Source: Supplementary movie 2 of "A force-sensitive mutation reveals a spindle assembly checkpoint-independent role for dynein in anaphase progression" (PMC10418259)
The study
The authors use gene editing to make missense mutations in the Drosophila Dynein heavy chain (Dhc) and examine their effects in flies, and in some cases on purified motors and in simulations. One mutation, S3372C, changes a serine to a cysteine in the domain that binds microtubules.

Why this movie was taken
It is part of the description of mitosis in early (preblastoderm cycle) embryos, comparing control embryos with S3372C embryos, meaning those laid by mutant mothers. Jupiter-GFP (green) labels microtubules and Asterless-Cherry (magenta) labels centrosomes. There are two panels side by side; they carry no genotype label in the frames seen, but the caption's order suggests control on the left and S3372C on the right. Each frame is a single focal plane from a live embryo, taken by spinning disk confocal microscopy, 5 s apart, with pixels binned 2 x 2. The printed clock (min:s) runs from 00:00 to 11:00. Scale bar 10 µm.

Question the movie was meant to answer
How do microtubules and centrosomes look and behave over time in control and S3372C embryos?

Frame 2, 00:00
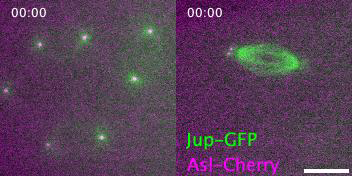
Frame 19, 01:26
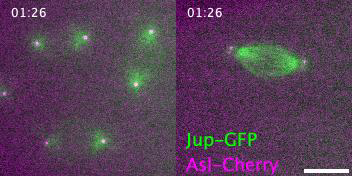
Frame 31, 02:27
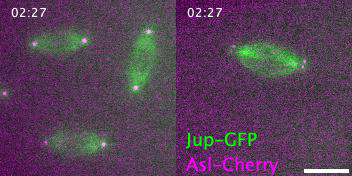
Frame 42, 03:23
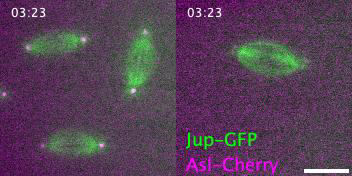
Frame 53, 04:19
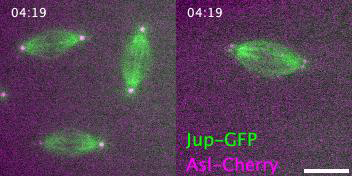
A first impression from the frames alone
Mutant spindle is split lengthwise by a dim slit rather than crossed by a transverse gap. Seen: from 00:00 to about 06:36, and again at 08:07-09:03, Jupiter microtubules bow around a void whose long axis runs pole to pole. Control spindles at 04:19 have at most a vague dimmer middle. They become hollow and bowed only as they elongate (05:14-05:35). Inference: the notes call the mutant spindle metaphase-like, but a longitudinal void need not be a metaphase plate. Chromosomes could be spread along the axis. Sister chromatids could have separated partly without spindle elongation. Or this could be the first zygotic division, whose gonomeric spindle is known in flies to hold the maternal and paternal chromosome sets side by side in two microtubule arrays; a lone, rather long spindle would fit. Dense chromosomes in an ordinary wide metaphase remain possible. The stage of the arrest depends on which is right.

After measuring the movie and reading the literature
Slit in arrested spindle is shifting bundle gaps
The dark lengthwise slit in this arrested mutant fly spindle is real but moves sideways and comes and goes, and is most likely a gap between microtubule bundles, of a kind that some normal spindles also show.

Two limits come first. Movie 2 has no chromosome marker, so what fills its slit is untested. And nothing measured here explains why the slit moves: lane depth followed neither centrosome brightness nor total GFP.

The slit itself is real. In the one mutant spindle, a lane up to about 4.4 um long and 1.1 um wide stands above noise. It is not a constant split. A mid-line lane appears in 65 of 131 frames; at other times weaker lanes lie about 2 um to one or both sides. A transverse dim equator is present in every window as well. The reader's contrast with the control holds in part: with one detector, a lane is found in 126 of 131 mutant frames, and in 22, 3 and 1 of 23 frames in the three control spindles. So one control of three has a steady lane before it elongates, shallower than the mutant's.

In movie 1, one mutant spindle has two lanes and a chromosome band lying across the axis at 67-79 degrees. Chromatin sits where microtubules are dim in four of four mutant windows, and equally in two of two control windows. Bundles with gaps are printed for one control and one mutant spindle in each of Figures 7A and S5C. The best reading is therefore gaps between microtubule bundles in an arrested metaphase-like spindle, about 75 % likely. That movie 2's slit holds chromosomes is inferred.

The idea of spread chromosomes is weaker than it first looks. In movie 3 the kinetochores of one mutant spindle stand in two columns in early frames, but just 10 of 58 frames have a gap larger than random spacing gives, and sisters were not paired. Mutant chromatin in movie 1 is looser than in one control, yet tightens with time. The paper gives an unchanged mean sister distance with larger variance. Scattering after long metaphase arrest is known in human cells, so this would be a further case, if true.

A first-division gonomeric spindle is unlikely, since the lane does not keep to the mid-line and most mutant embryos have passed the one-nucleus stage. Nuclei here could not be counted, and twin peaks at one pole in some windows and two Rod masses in movie 4 keep it open. Fused spindles occur in this mutant but those progressed.

The paper prints this spindle with its slit, labelled metaphase, without comment. What is left as new is small: in one spindle, the gap is lengthwise and shifts.

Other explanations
1. Chromosomes spread along the axis, or sisters partly apart, as main cause of the long lane: 0.15. For: movie 3, 1 mutant spindle, Spc25 spots in two columns with an empty gap of 1.9-2.4 um in frames 3-7; gap at least 1.5 um in 33 of 58 frames. Against: only 10 of 58 frames have a gap larger than random spots over the same range give (p < 0.05, uncorrected), so the two-column order is weak and intermittent, although the axial spread remains; sister pairing unknown. The two-group separations of a check (about 2.8-3.8 um, control about 0.7-1.3 um before anaphase) are inflated for scattered spots. Movie 1 mutant chromatin becomes tighter, not looser, with time (tilt-corrected axial SD 1.28, 1.16, 0.82, 0.73 um; 1 control 0.59, 0.64), perhaps through focus. Fig 7B: mean sister distance unchanged, maximum about 2 um. Fig 7A, S5C, S6 mutant: compact row, paired puncta or plate.
2. Gonomeric first-division spindle: 0.05. For: lone spindle in view; two Rod masses side by side in movie 4; two pole peaks 1.1-1.3 um apart at the left pole in frames 60-69 and 97-113; wild-type first spindles show two chromosome masses in 40 % of embryos (PMC12239628). Against: lanes do not keep one mid-line; poles single in the average; about 80 % of mutant embryos (N = 201) are in early cleavage, about 13 % in the '1 nucleus' class (Fig 5B). Nuclei in this embryo cannot be counted.
3. Two fused spindles: 0.04. For: two centrosomes at each pole (Fig S4C legend); fused spindles progressed in the 3 of 60 movies that showed progression. Against: no progression here; moving lanes.
4. Focus change alone: 0.01; correlations null.

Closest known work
Nearest, opened: PMC11215527 (journal version of the source, passages) and PMC10418259 (source): same spindle, called metaphase; bundles ending at kinetochores and variable sister distance reported; broader poles and rounder spindles stated. Left as new: only that the gap is lengthwise, shifts, and is off the mid-line half of the time in this one spindle.
PMC12239628 (opened, passages): Drosophila first mitosis with two parental chromosome masses; Elys mutants arrest metaphase-like. Differs: first division only, fixed, different gene.
PMC3149067 (opened, passages): long metaphase arrest in human cells, including a Spindly mutant, gives uncoordinated cohesion loss and chromosome scattering. Differs: human cells; here scattering is unproven.
PMC5845649, PMC4728446 (abstracts in search only): kinetochore and bridging fibre bundles.

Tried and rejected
A fixed lengthwise split: rejected for this spindle (mid-line lane in 65 of 131 frames). 'No lane in control metaphase': rejected for 1 of 3, upheld for 2 of 3. Focus as the cause of movement: three correlations near zero. Two kinetochore columns as a stable state: 10 of 58 frames above random. Chromatin-in-dark-places as a mutant feature: rejected, control alike. Progressive loosening of chromatin: opposite trend. Control contrast from frame 62 on: discarded, boxes clip the spindles. Gonomeric or scattering report for this mutant: none in searches.

